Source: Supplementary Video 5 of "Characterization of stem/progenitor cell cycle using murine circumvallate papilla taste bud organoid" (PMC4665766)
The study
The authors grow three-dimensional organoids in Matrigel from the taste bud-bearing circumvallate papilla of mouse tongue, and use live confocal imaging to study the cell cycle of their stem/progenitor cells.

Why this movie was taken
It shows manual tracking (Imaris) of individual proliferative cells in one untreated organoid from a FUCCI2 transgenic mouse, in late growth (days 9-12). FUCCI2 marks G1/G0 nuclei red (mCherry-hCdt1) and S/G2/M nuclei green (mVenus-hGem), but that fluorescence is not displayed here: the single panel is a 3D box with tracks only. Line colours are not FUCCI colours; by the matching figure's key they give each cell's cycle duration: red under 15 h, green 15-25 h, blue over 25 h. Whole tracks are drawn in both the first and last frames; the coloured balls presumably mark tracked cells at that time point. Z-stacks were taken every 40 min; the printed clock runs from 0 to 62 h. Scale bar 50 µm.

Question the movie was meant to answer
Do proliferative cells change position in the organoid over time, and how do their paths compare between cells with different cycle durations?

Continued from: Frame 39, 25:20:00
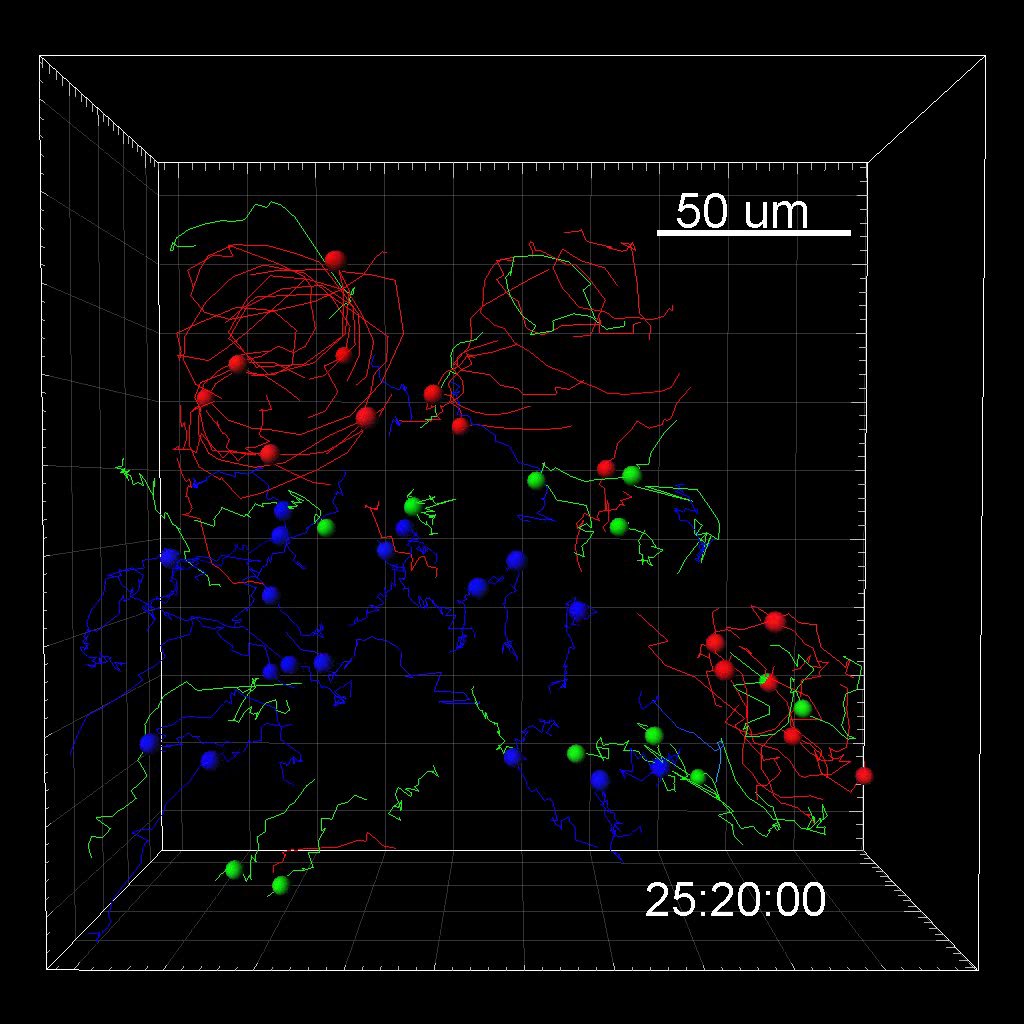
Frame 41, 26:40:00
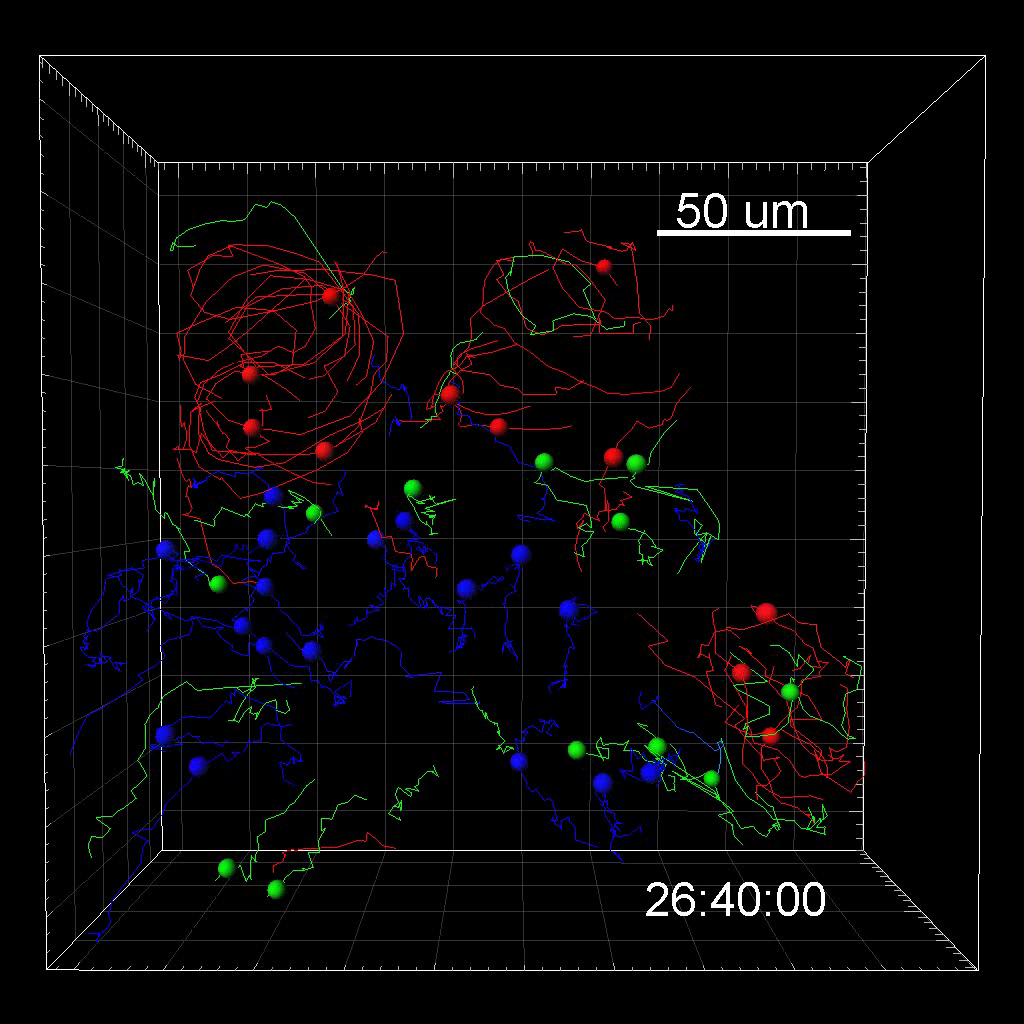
The short-cycle progenitors keep turning counterclockwise in the loop nest, though fewer are followed. One climbs and turns across the top, covering about 16 µm, one along the bottom covers about 15 µm, mostly before 26:00, and another leaves the descending side for the bottom sweep, while an interior cell barely moves after 26:00. Tracked markers fall from six to four here and from about eight to four in the opposite cluster. These tracks probably end at the cells' next divisions: in the companion FUCCI2 recording of this organoid, most tracked cells are hGem-positive when their track stops and the signal is gone within 40 minutes, as expected when hGem is degraded at mitotic exit.

In the neighbouring region, the two short-cycle cells move away rightward by about 5 and 10 µm. By 26:00 tracking begins in its previously empty upper loop; that cell shifts about 6 µm up and inward, too little to establish rotation.

Most long-cycle progenitors shift 1-5 µm, but one close pair parts from about 6 to 11 µm and another moves together by roughly 8-12 µm. This class is therefore slower on average, not fixed in place.

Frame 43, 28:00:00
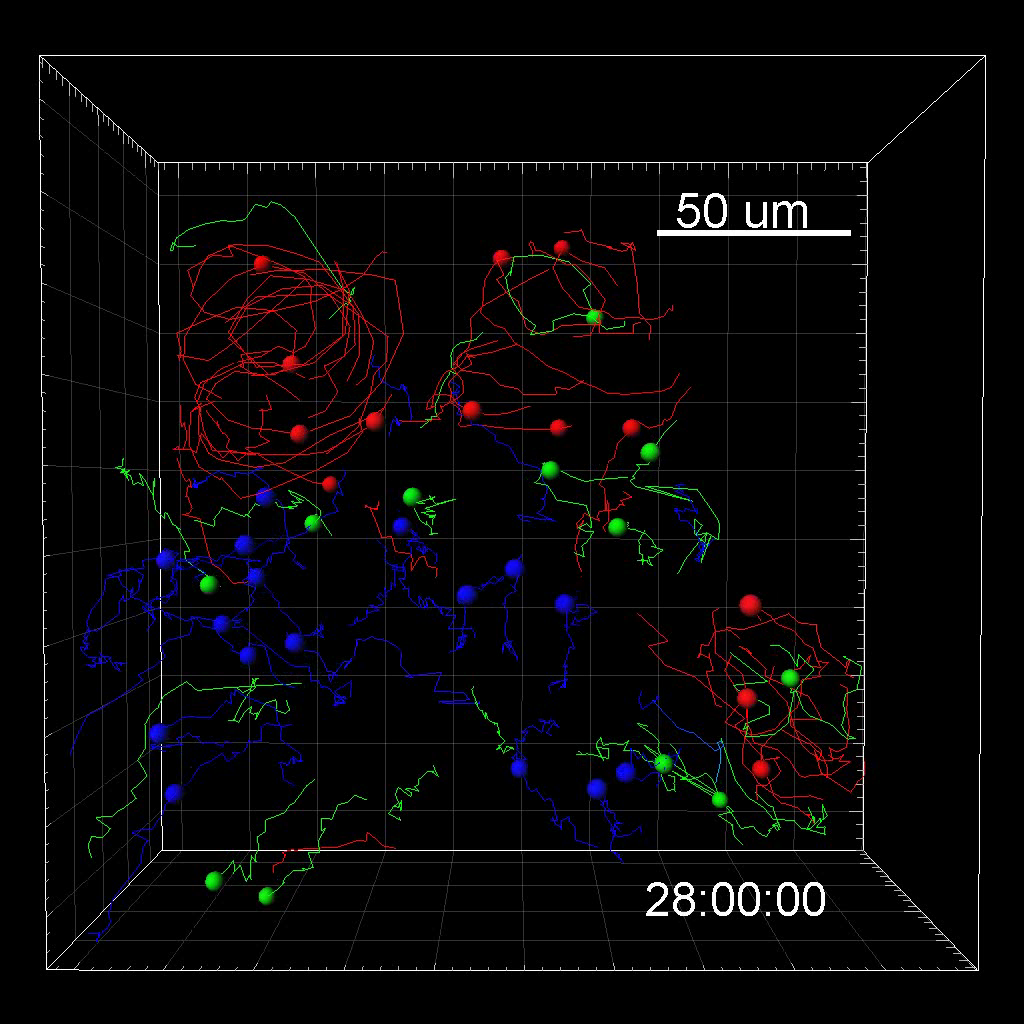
The loop nest keeps turning counterclockwise and now recruits its sluggish interior: the cell that had stalled moves about 11 µm rightward, as expected below the rotation centre. Another crosses the top by about 20 µm, while two along the bottom advance roughly 12-15 µm, one speeding up after 27:20. Coupled crawling by neighbours probably carries them at unequal speeds.

In the neighbouring upper loop, one short-cycle cell sweeps about 12 µm leftward over the top, joined at 27:20 by a second marker moving the same way. This suggests counterclockwise rotation, but no return stream is yet followed. Below it, the two short-cycle cells move rightward by about 7 and 15 µm, parting further.

In the opposite cluster, the top cell moves leftward, two others descend and a more interior one rises, by about 4-9 µm. This continues the slow counterclockwise turning of the last few hours, the reverse of its motion before about 20 h, though movement is small.

Long-cycle progenitors mostly shift 1-6 µm, several outward together, consistent with tissue expansion or drift; one travels about 9 µm.

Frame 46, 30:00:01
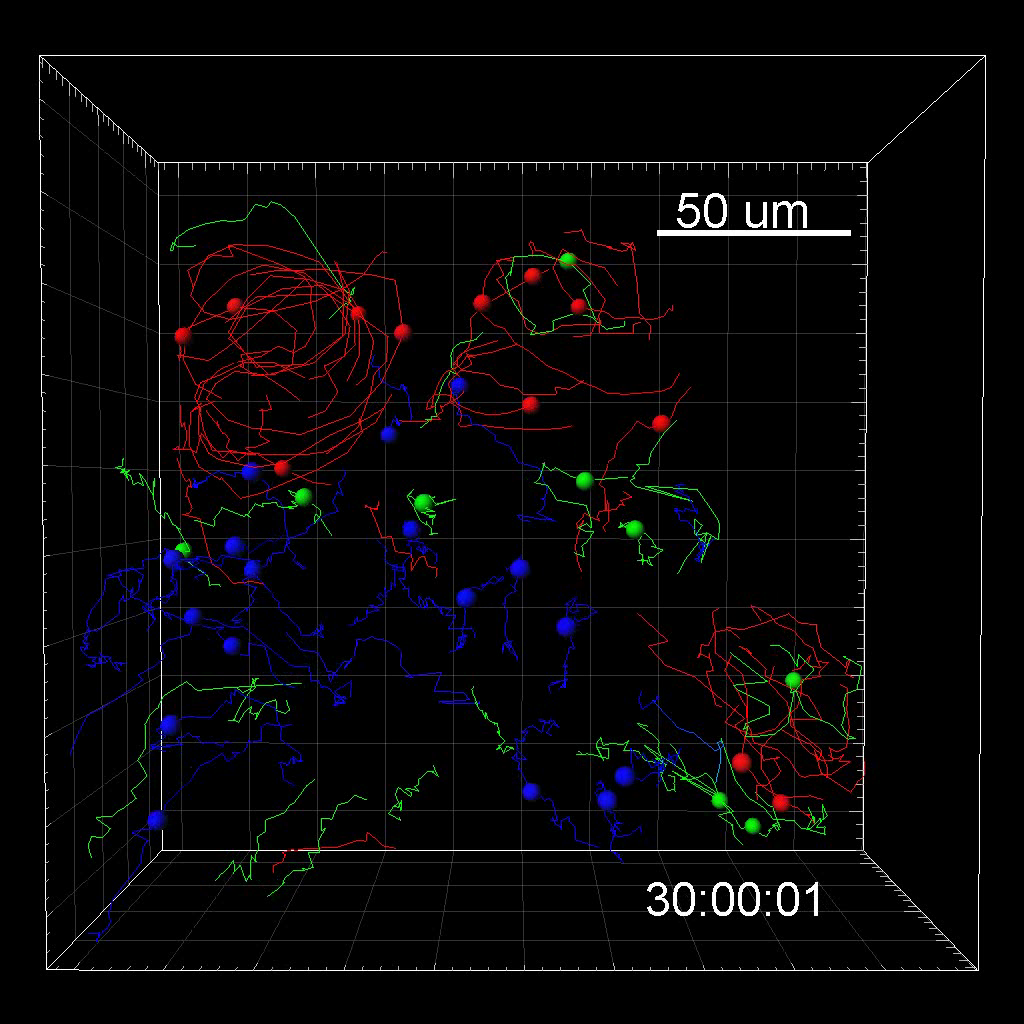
Two loops of the organoid epithelium are now clearly turning counterclockwise. In the original nest, one short-cycle progenitor descends its flank by about 29 µm, and the formerly sluggish interior cell swings about 26 µm up and leftward on a tighter path. Two others, a pair by 28:40 and perhaps the products of a division, climb about 17 and 25 µm, the outer one farther, as expected for neighbours carried at different radii. A cell just beneath moves about 13 µm against the flow, so it probably lies outside the rotating layer or at another depth.

In the neighbouring upper loop the missing return stream appears: a 15-25 h cell rises about 16 µm while a short-cycle cell descends opposite. Location, not just cycle length, therefore governs circulation. By 29:20 a second short-cycle marker appears about 5 µm from another that continues over the top; it may be a sister or a newly tracked neighbour.

In the opposite cluster, inner-flank cells descend about 10-16 µm, favouring counterclockwise turning, though its top cell briefly moves the other way. Beside it, one 15-25 h cell jumps more than 20 µm in 40 minutes, either a sudden move or a manual tracking error. Long-cycle cells shift only 1-8 µm.

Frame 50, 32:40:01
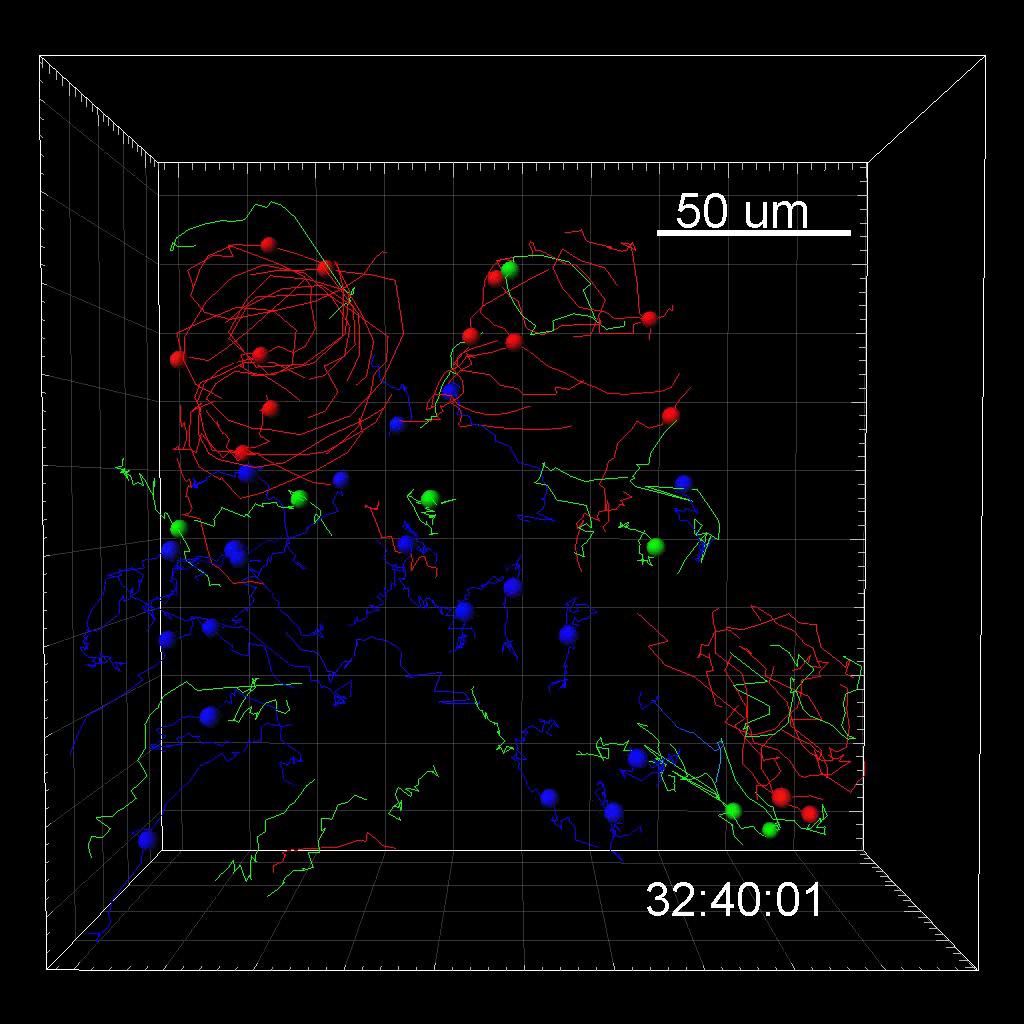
Both loops of epithelium keep turning counterclockwise, and the neighbouring upper loop now shows most of its circuit. There, a 15-25 h cell moves about 14 µm across the top and begins to descend, one short-cycle progenitor descends about 20 µm and turns rightward, and another moves about 18 µm along the lower side. Circulation again includes both cycle classes.

In the original nest, two short-cycle progenitors climb and cross the top by about 30 µm each. Two others descend together at first, then part: one slows almost to a stop on the outer flank, while the other cuts inward and rightward. At 32:00 two new markers appear just ahead of this second cell, about 11 µm apart, and its own marker ends, consistent with its division into daughters carried on by the flow. The cell beneath still moves against the flow, about 11 µm, so it probably belongs to a separate layer.

In the opposite cluster, four cells shift down and outward by 5-14 µm, compatible with counterclockwise turning, but no return stream is tracked. Long-cycle progenitors mostly move 1-9 µm, one reaching about 10 µm. A short-cycle cell outside the loops shifts only 3 µm, again pointing to location.

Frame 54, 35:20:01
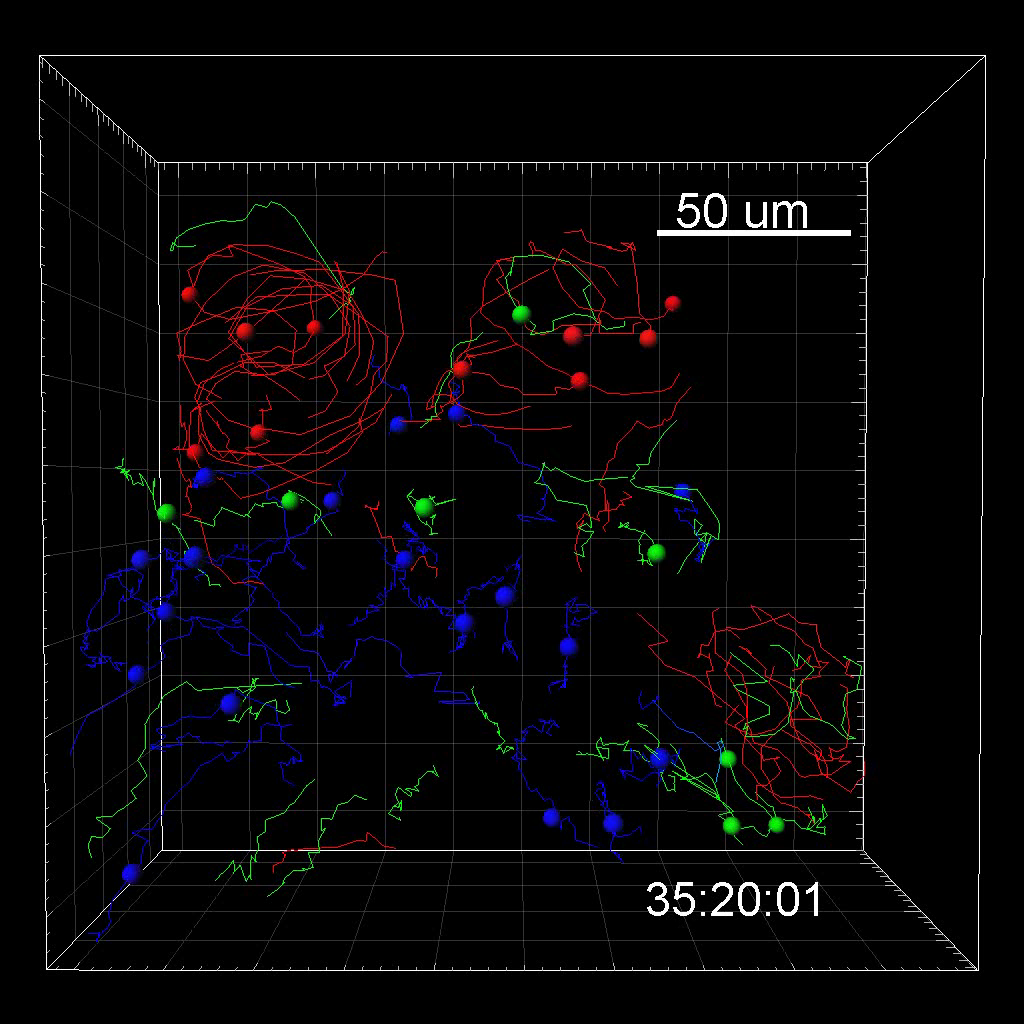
The epithelium beneath the original loop nest is now visibly sliding against it. Four long-cycle progenitors there move leftward or down and left by about 8-12 µm, and the short-cycle cell at the nest's lower edge goes with them. That cell therefore probably belongs to a neighbouring stream, not a stray layer. Another long-cycle cell farther below moves about 6 µm the other way, so this region could itself be turning slowly. Long-cycle cells elsewhere mostly shift 0-6 µm, which again favours location over cycle length.

Inside the nest, one cell crosses the top and turns down its flank by about 25 µm. Two interior cells swing right and upward by 16-19 µm, continuing the counterclockwise rotation.

In the upper loop, a 15-25 h cell and a short-cycle neighbour descend together by about 12 µm, their markers overlapping at the end, so the flow again carries both classes alike. Two more short-cycle markers appear on its lower and outer sides by 35:20; either division or newly begun tracking would explain them.

In the opposite cluster, both short-cycle tracks end by 34:40, so its rotation can no longer be tested with them.

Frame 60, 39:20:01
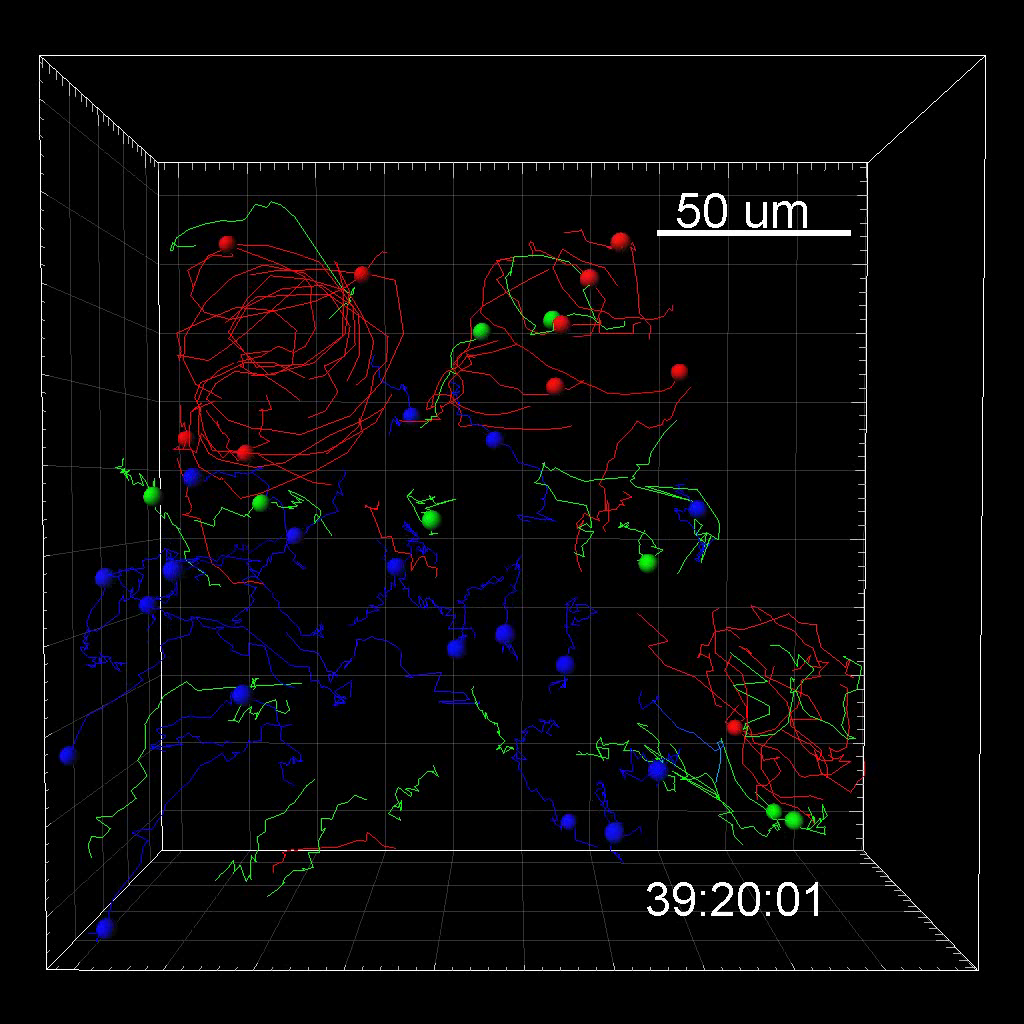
Counterclockwise rotation continues across the whole upper loop, but in the original nest it is now clear only in the upper part. There, one short-cycle progenitor turns off the descending flank and crosses the interior to the opposite side, shifting about 45 µm, while another passes leftward over the top. Two lower cells move only about 4-6 µm, so the nest no longer turns as a whole, probably because cells slide at different radii or depths.

The upper loop now shows strong coordination: two short-cycle cells sweep about 25 µm rightward below, while two others climb about 15 and 26 µm and turn leftward. A long-cycle cell beneath shifts about 12 µm with the lower stream, supporting location as the determinant of movement.

Long-cycle cells can also travel far. Two on the flank beneath the nest move steadily outward by about 28 and 16 µm in projection, probably through tissue expansion or a separate stream, although perspective may exaggerate this.

In the opposite cluster, a 15-25 h cell descends the inner flank by about 18 µm. A short-cycle track begins there by 38:00 and also descends, reopening the rotation test, but no return stream is tracked.

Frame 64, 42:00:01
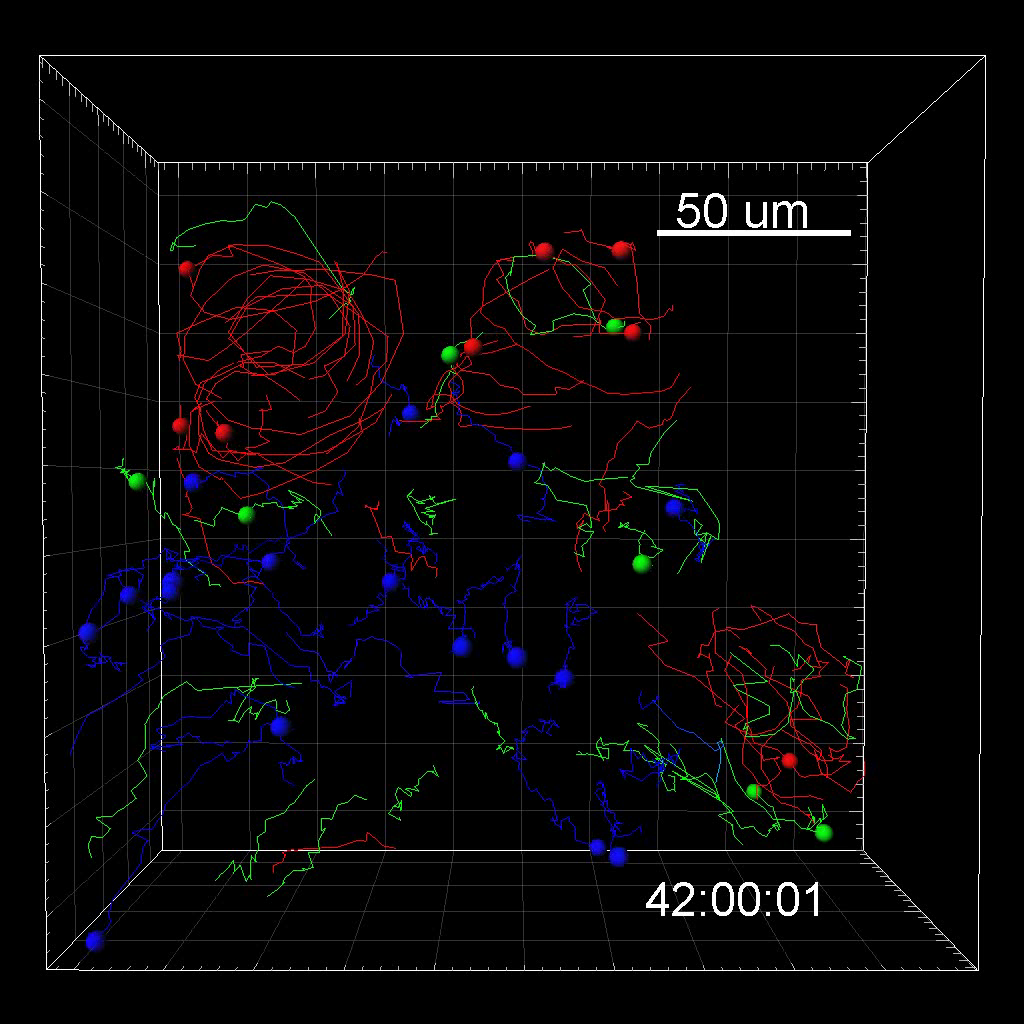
Counterclockwise rotation continues in the upper loop but becomes patchy in the original nest. In the upper loop, one short-cycle progenitor and a 15-25 h neighbour travel together rightward along the lower side by about 16-18 µm, while another short-cycle cell crosses the top leftward by about 14 µm. On the descending flank, a short-cycle marker appears by 40:00 beside a 15-25 h cell, and the two then descend together. If they are sisters, their cycle lengths differ, but tracking may simply have begun there.

In the nest, one cell turns across the top by about 12 µm, but two lower cells creep about 4-8 µm against the flow, perhaps slipping at another depth.

In the opposite cluster, an inner-flank cell sweeps about 16 µm toward the bottom, favouring counterclockwise turning. Two 15-25 h cells there part from about 6 to 21 µm, one moving against that direction.

Most long-cycle progenitors shift 1-10 µm, though one travels about 15 µm. Two on the flank beneath the nest stay so close that their markers overlap throughout, the opposite of the dispersal seen in the loops.

